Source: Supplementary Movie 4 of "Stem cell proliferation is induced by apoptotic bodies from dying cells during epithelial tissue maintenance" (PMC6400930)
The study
The authors use a drug-activated enzyme to damage a subset of p63-positive basal stem cells in the bi-layered epidermis of living zebrafish larvae, and follow the damaged cells and their neighbours by time-lapse confocal imaging. They also test the part played by Wnt signalling.

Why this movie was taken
It follows tagged Wnt8a in cells induced to die. The larva carries a basal-cell GAL4 driver with UAS-nitroreductase-mCherry (magenta: basal cells expressing the enzyme) and heat-shock-inducible Wnt8a-GFP (green: tagged Wnt8a). In the methods, larvae are heat-shocked at 37 °C for 1 h at 3 days, about 18 h before the assay, then given 10 mM metronidazole for 4-5 h at 4 days to induce apoptosis; imaging is in the tail fin region. Single panel, maximum intensity projection. Stated timing is one image every 2 min for 2.5 h, but the file has only 28 frames, so the interval and span shown are uncertain. No clock or scale bar is visible in the first and last frames.

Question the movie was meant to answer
How do the shape and surroundings of a basal cell induced to die change over time, and where is the Wnt8a-GFP signal?

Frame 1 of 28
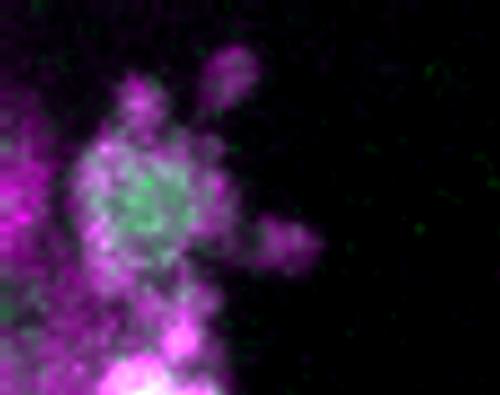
The epidermis of a larval zebrafish has an outer periderm lying over p63-positive basal stem cells, which attach to the basement membrane and divide to replenish the tissue. Here a subset of basal cells makes nitroreductase-mCherry, which converts metronidazole into a DNA-damaging product, so those cells die while enzyme-free neighbours are largely spared. The cells were also heat-shocked to make Wnt8a-GFP, a tagged version of a secreted, lipid-modified ligand that normally travels only short distances, on membranes, vesicles or cell extensions. The experiment asks whether a dying stem cell carries Wnt8a as it breaks up, which could bring a proliferative signal to surviving neighbours.

The central basal cell already appears to be in apoptosis. Its body is rounded and knobbly, and mCherry-filled lobes bulge from it, as expected when actomyosin contraction drives membrane blebbing. Two rounded mCherry fragments lie apart from it, probably shed apoptotic bodies, although thin tethers could be too dim to see. Wnt8a-GFP is concentrated in patches over the cell body, with little in the separate fragments; the projection cannot show whether it is inside the cell or on its surface. The very bright, compact mCherry mass below may be another condensed dying cell, and it has GFP signal too, more per unit mCherry than the broad mCherry tissue on the closed side. The central cell is therefore probably not the only source of Wnt8a here.

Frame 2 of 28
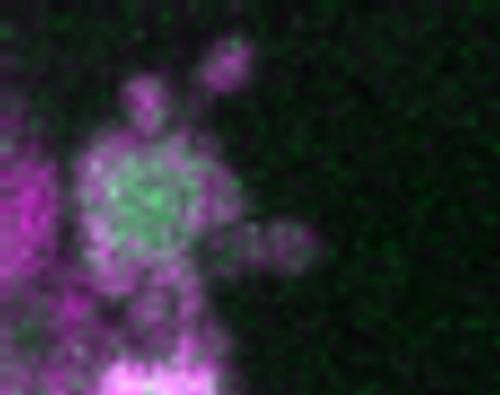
The dying basal cell keeps reshaping its edge while its main body stays in place, as expected of an apoptotic cell still blebbing rather than one that has already fallen apart. The lobe at its top now has a rounded head on a narrower neck, so cytoplasm is probably being pinched toward a future apoptotic body, though it has not separated. The fragment beyond that lobe has shifted slightly and looks more compact. The fragment on the open side now shows dim mCherry material reaching back toward the cell, so it may be a tethered protrusion and not the shed body suggested earlier.

Wnt8a-GFP still fills the middle of the cell, with an mCherry-rich rim and lobes around it, so most of the tagged ligand remains with the main body. Faint GFP specks on the fragments are not yet convincing evidence of Wnt8a export, because GFP-channel background has risen everywhere. The small condensed mass below is no longer distinct from its larger neighbour; merging and drift are both possible.

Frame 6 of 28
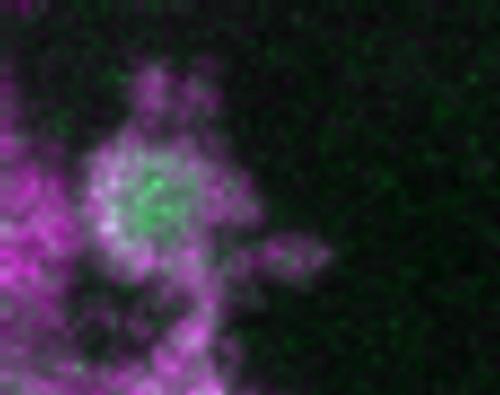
The dying basal cell is drawing material back toward itself as well as pushing it out, so its surface is still mechanically active. The outer fragment beyond the top lobe first stretched toward the cell, then came to lie beside that lobe, above a shared mCherry-containing base. This fits a tethered protrusion retracting, probably through actomyosin, better than the shed apoptotic body suggested at first, although a free fragment sliding back remains possible. The top lobe has not pinched off. The fragment on the open side persists, now clearly joined to the cell by mCherry, and the side lobe above it has become more pointed.

Below, mCherry has thinned out, leaving a gap crossed by a strand between the cell and the mass beneath. Separation or contraction of the cells could explain this, and the strand's owner is unclear.

Wnt8a-GFP stays in the cell's centre, inside an mCherry-rich rim. The open-side protrusion also has a weak GFP signal by frames 5-6, nearly twice that of the broad mCherry tissue at matched mCherry brightness. Some Wnt8a may therefore already be in this protrusion, but the signal is close to noise and nothing has left the cell.

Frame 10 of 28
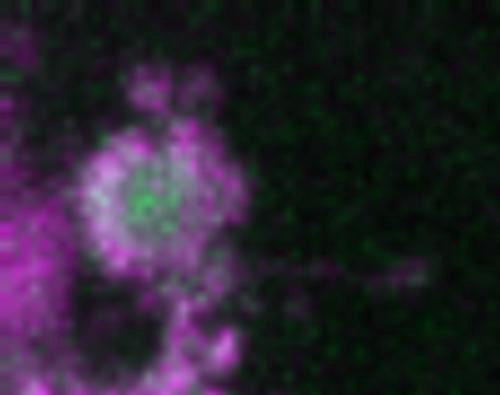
The dying basal cell is now stretching out its periphery while its body stays rounded. On the open side, the process creeps outward through frame 9, then its tip shoots out by almost half a cell-body width in the last interval, leaving a small tip far away on a faint, broken mCherry trail. This supports a tether being drawn out, perhaps by the fragment's own motility or by an unlabelled neighbour or phagocyte pulling on it; whether it has snapped is unclear.

The two upper fragments have rounded up and are nearly cut off from the body, although a faint neck comes and goes. They have not been drawn back in, which weakens the earlier retraction reading. A separate dim mCherry body also enters from the closed side, above the neighbouring tissue, so not all loose material here need come from this cell. The pointed side lobe has broadened into the body's edge, so blebbing continues. Below, the strand has broken into bright beads, probably condensed or fragmenting cell material.

Wnt8a-GFP remains mainly in the cell's centre. The open-side process again has about twice the GFP of tissue with matched mCherry in frames 7-8, before it thins, so it may carry a little Wnt8a; the distant tip is too dim to judge.

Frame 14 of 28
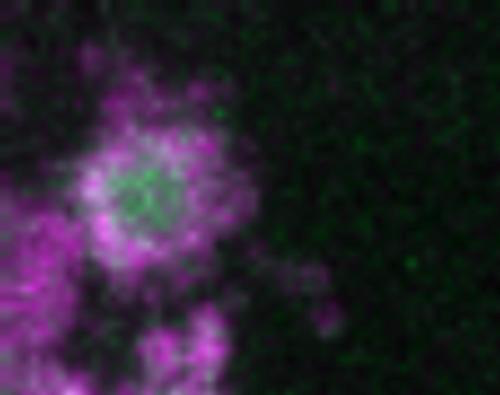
The dying basal cell still has mobile, extensible processes, and its body has not fallen apart. On the open side, the long extension shortens and thickens, then resolves into two dim mCherry fragments, much nearer the cell than the earlier tip and with only a faint link back. Recoil of a stretched tether followed by breakage would explain this, so the outward drift I described was not sustained.

The two upper fragments now rejoin the body through a broad mCherry base. This revives the view that they were tethered protrusions, although overlap in projection could mimic rejoining. The small tip beyond them was not pushed out by this cell: it is the mobile mCherry body that entered from the closed side, crossed toward the top lobe and touched it at frame 13. It has no more GFP for its mCherry than the neighbouring tissue, so it probably comes from another cell. A soft new lobe swells from the open side, so blebbing continues. Below, the strand withdraws into the lower mass and leaves a gap, which suggests that it belonged to that neighbour.

Wnt8a-GFP stays in the centre, now a clearer area with little mCherry, perhaps a retained internal pool. Weak GFP also fills the new open-side lobe, above the level in tissue with matched mCherry, so the ligand is not wholly confined to the centre. The isolated GFP specks outside are no larger than noise, so export remains unshown.

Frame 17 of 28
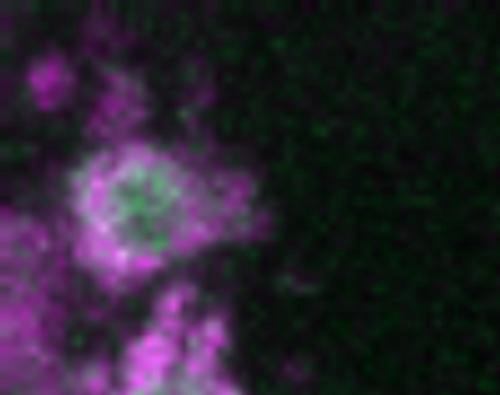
The dying basal cell releases its first clearly separate fragment on the open side while pushing out a new lobe there, so blebbing and fragmentation run side by side. By frame 15 the outer of the two dim open-side fragments lies alone beyond an empty gap and travels away past the lower mass, while the inner one merges with the cell's flank. The new lobe then grows and turns angular, drawing the body into a taper.

Above, the broad base narrows again into one lobe with a dimmer fragment beside it, so the rejoining seen earlier did not last. A rounded, bright mCherry body now sits apart from the top lobe, farther toward the closed side than the small mobile body had been. It may be that body, moved back and brought into the imaged depth, or a second one. It was not seen pinching off this cell and has little GFP for its mCherry, so debris from another dying cell is more likely. Below, material bridges the gap, then resolves into a finger continuous with the lower mass, supporting its ownership by that neighbour.

Wnt8a-GFP stays central but patchier. The new lobe also carries weak GFP, more than tissue with matched mCherry in all three frames, so some Wnt8a has probably entered it.

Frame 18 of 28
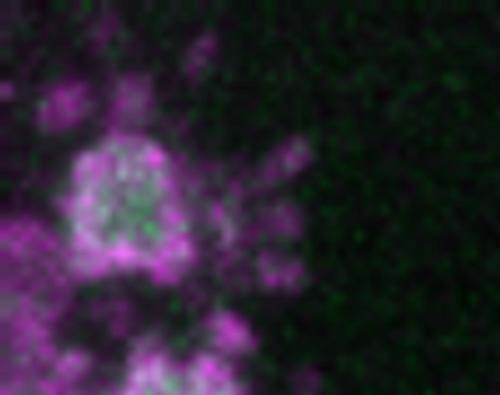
The dying basal cell has abruptly broken up on its open side: within one frame interval, the angular lobe gives way to several mCherry fragments spread outward from the body. A thin, pale sliver lies nearest the cell, with three small pieces farther out and dim mCherry between them. This is the most extensive apoptotic-body-like fragmentation so far, probably driven by actomyosin contraction and loss of cortical support, although faint tethers may persist. The remaining body is more compact, with a sharper mCherry-rich rim, as if the lobe's cytoplasm was shed and not drawn back in.

Above, the dimmer of the two upper fragments has also moved out and now stands apart from the cell as a small rod, another likely apoptotic body. The bright round body on the closed side has shifted toward the cell, which fits loose debris moving independently. In the lower mass, the finger pulls back while a neighbouring projection rounds into a bud.

Wnt8a-GFP stays mostly in the main body. The sliver nearest the cell has the clearest GFP overlap and the three outer pieces less; all have more GFP for their mCherry than the bright round body. As the lobe carried weak GFP before it broke, its pieces probably took some Wnt8a with them.

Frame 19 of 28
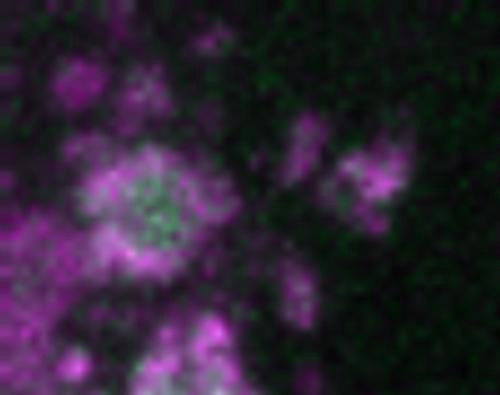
The dying basal cell's open-side fragments have now scattered well away from it. The dim mCherry that linked them to the body has largely cleared, leaving a faint thread from the body toward the outer cluster, so they are mostly convincing apoptotic bodies, perhaps with one last tether. Two elongated pieces flank the gap, and a larger, brighter, irregular cluster lies farther out, where there was no mCherry one frame earlier. The middle fragment and the sliver may have moved there and clumped, but the cluster looks too large and bright for the middle fragment alone, so material entering the imaged depth is also possible. If the middle fragment did move there, it travelled about two-thirds of a cell-body width in one interval; recoil after tethers broke, or transport by an unlabelled neighbour or phagocyte, could do this.

The small upper rod keeps moving away from the cell. The remaining body has rounded up and already bulges again on the open side, so shedding has not ended blebbing.

Wnt8a-GFP remains strongest in the body's centre, inside the mCherry-rich rim. GFP also overlaps the outer cluster, which has more than twice the GFP for its mCherry of the bright round body above. The same display and brightness thus give different results in two fragments, which strengthens the case that the cluster carries some Wnt8a; uptake by neighbours is not shown.

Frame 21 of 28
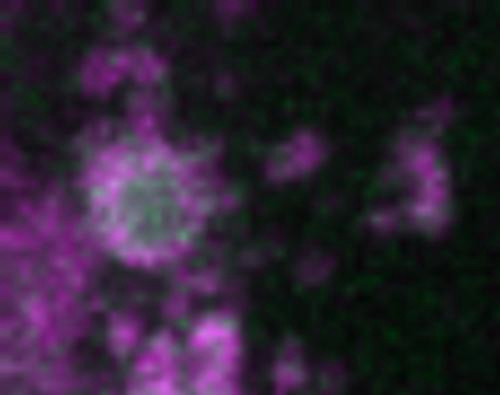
The apoptotic bodies are now moving independently of the dying basal cell, which supports true detachment. The outer cluster travels farther out by nearly half a cell-body width and stretches from a compact clump into a curved band with a small satellite, while the upper inner piece turns and shortens nearly in place. The lower piece probably moves away along the flank of the lower mass, and a faint round fragment appears behind it. The small upper rod leaves in another direction, away from the cell's top. Such different paths argue against simple tissue drift; an unlabelled neighbour or phagocyte could be pulling or reshaping the cluster, but none is visible.

The main body rounds up as its new open-side bulge largely subsides, so blebbing there is now weaker. Above, the top lobe narrows to a thin stalk whose head meets the bright round body in an arch. As that body approached from the side with little GFP, the arch is more likely contact or overlap than a shared protrusion.

Wnt8a-GFP remains a rounded central pool inside the mCherry-rich rim. The outer cluster keeps its GFP overlap as it moves and changes shape, clearest at its lower end and satellite, which supports carriage by this fragment; the earlier GFP pocket did not persist.

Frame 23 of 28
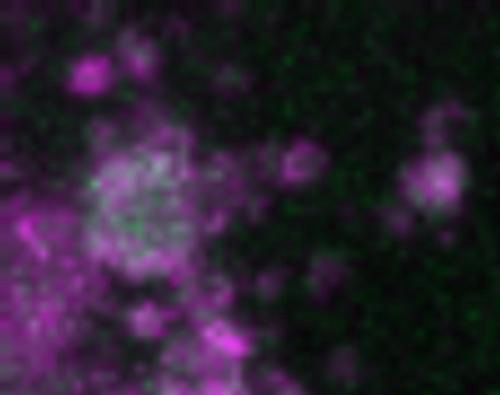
The dying basal cell has now lost the head of its top lobe. The arch separates into two rounded mCherry bodies and the stalk disappears, leaving only a low, dim shoulder on the cell. The body nearer the cell's midline is the shed head of the lobe, although a very thin tether could remain; the brighter one is the round body that came in from the side. On the open side, dim mCherry lobes and flecks spread beside the body and reach toward the inner piece, so the cell's edge is still blebbing or shedding.

The apoptotic bodies already released are rounding up. The inner piece becomes a small ring, and the outer cluster contracts from a curved band into a compact mass with a short tail and almost stops travelling. Membrane tension in sealed vesicles would do this, as would packing inside an unlabelled phagocyte.

The main body's mCherry-rich rim fades and its Wnt8a-GFP becomes patchier, mixed with mCherry, perhaps because internal compartments are breaking down; a shift in depth could look similar. The outer mass has its clearest GFP overlap yet, more than twice the GFP for its mCherry of the bright upper body, so it probably carries Wnt8a. The shed lobe head has no GFP beyond what tissue of similar mCherry shows. Below, mCherry again bridges to the lower mass, with ownership unclear.

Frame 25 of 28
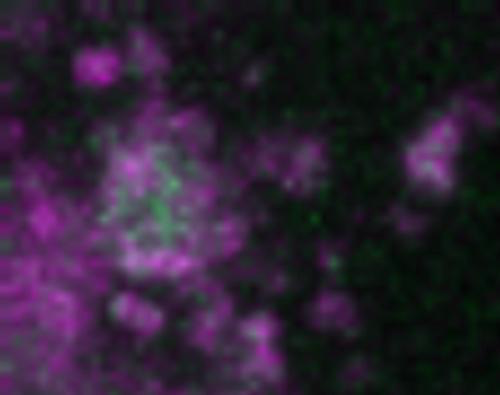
The dying basal cell keeps blebbing after losing its top lobe, so its cortex is still active. A dim mCherry column rises again from the shoulder toward one of the two upper bodies, then a rounded lobe swells beside its base; that body may still be tethered, while the other looks separate. On the open side, flecks give way to a rounded bud.

Wnt8a-GFP gathers into a clearer, elongated central streak with little mCherry, and the mCherry-rich lower rim returns. This weakens my suggestion that internal compartments were breaking down.

The lower mass now fragments too: its bright part shifts outward and separates into pieces, with a dark gap where the mass lay. The small body beneath the cell lengthens into a two-lobed form, paler at one end, making it another possible Wnt8a carrier of uncertain origin. The outer mass stretches again with a trailing tail, and the inner ring becomes diffuse. Such repeated reshaping argues against simple rounding of sealed vesicles, and suggests tethering or handling by unlabelled cells.

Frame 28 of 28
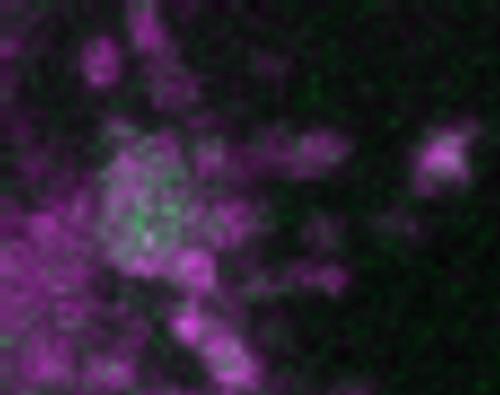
The dying basal cell is still dividing into smaller pieces at the end of the movie, leaving a compact oval body. The column above it loses its base and becomes an elongated mCherry fragment across a dark gap, so the tether suspected earlier has probably broken. On the open side the opposite happens: the inner piece ends up at the tip of a dim mCherry band that reaches back to the body, so it may have been tethered, or new protrusion or debris may have filled the space. At the lower open-side corner, the mCherry-rich rim thickens and then rounds into a bud, consistent with continued contractile blebbing. A thin strand links this bud to a bright bead and rod below. The small body beneath the cell disappears from its former place and may have become that bead, so its origin remains uncertain.

The outer mass stretches, then compacts again, still suggesting tethering or handling by an unlabelled cell.

Wnt8a-GFP remains strongest in the body, in central spots, but the centre is about a third dimmer than near the start while its mCherry has changed little. The GFP patch does not widen, so this is not simple spreading; loss with shed material, bleaching or a change in depth could each contribute. The outer mass keeps its GFP overlap through the last frame, with a dip at frame 27. Overall, the movie supports fragmentation of a Wnt8a-bearing cell and probable carriage by at least one fragment, but shows neither neighbour uptake nor proliferation.

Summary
Basal stem cells renew the larval epidermis. Nitroreductase-mCherry converts metronidazole into a DNA-damaging product, so enzyme-bearing basal cells die; this cell, heat-shocked earlier, also holds Wnt8a-GFP. Times are frame numbers: at the stated 2 min interval the movie lasts about 54 min, but over the stated 2.5 h frames would be about 5.6 min apart.

The basal cell was already rounded and lobed at frame 1. Through frame 14 it mainly remodelled: lobes swelled, and an open-side process shot far out at frame 10, then shortened. A first dim fragment was clearly separate by frame 15. At frame 18 the open-side lobe gave way to several fragments, which dispersed by frames 19-21, and a small upper fragment moved off in another direction. The top lobe lost its head by frame 23. Blebbing continued to frame 28, leaving an oval body. Contractile actomyosin probably drives this, but it is unlabelled. Wnt8a-GFP stayed mostly central but dimmed there by about a third. A neighbouring mCherry mass, also with some GFP, broke up around frames 24-25, and a bright round body above (frames 15-28) probably came from another cell.

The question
The movie answers partly. The shape change is clear: a rounded, blebbing basal cell becomes an oval body surrounded by scattered mCherry fragments (compare frames 1, 10, 18, 21 and 28). The surroundings are less clear, because unlabelled neighbours, periderm and phagocytes are invisible and the origin of some fragments is uncertain. Wnt8a-GFP lies mainly in the main body, inside an mCherry-rich rim (frames 1, 10, 18 and 21), and dims without spreading. Weak GFP is also present in the open-side process and lobe before break-up (frames 5-8 and 13-17) and in the outer fragment mass from frame 19 to the end. That mass averages about 0.44 GFP per unit mCherry in display units, against about 0.30 in the neighbouring tissue and 0.17 in the bright round body. It therefore probably carries Wnt8a, while other fragments show little or none; with no GFP-free control, bleed-through cannot be fully excluded. Uptake, signalling and neighbour proliferation are not shown.

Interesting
1. Processes stretch and shorten before the main break-up (frames 6-14), and dim threads or bands still join some fragments to the body afterwards (frames 19 and 28). Tethers may delay release of apoptotic bodies or keep them near the cell; in T cells, string-like apoptopodia help separate blebs into apoptotic bodies (PMC4490561). Confidence is moderate, since thin links may be too dim to see. Test: a membrane marker with faster, deeper imaging, and ROCK or myosin inhibition.

2. The outer mass travels, stalls, compacts and stretches again (frames 19-28) while other fragments follow different paths. An unlabelled epidermal neighbour or phagocyte may be handling it. In later work on this tissue, p63-positive basal cells engulfed such bodies, and macrophages engulfed too few to clear them (PMC11578469). Confidence is low to moderate; tethers or changes in depth could contribute. Test: label macrophages, and separately basal cells and periderm, with a pH-sensitive marker for engulfment.

3. GFP and mCherry are divided unequally. The centre is rich in GFP and poor in mCherry, the outer mass is intermediate, and the bright round body has almost no GFP, perhaps because it came from a cell without Wnt8a-GFP. Retention in secretory compartments could hold much of the ligand in the body. Confidence is moderate for the pattern and low for the compartment. Test: ER, Golgi and nuclear markers, mCherry-only and GFP-only controls, and GFP/mCherry ratios in single optical sections.

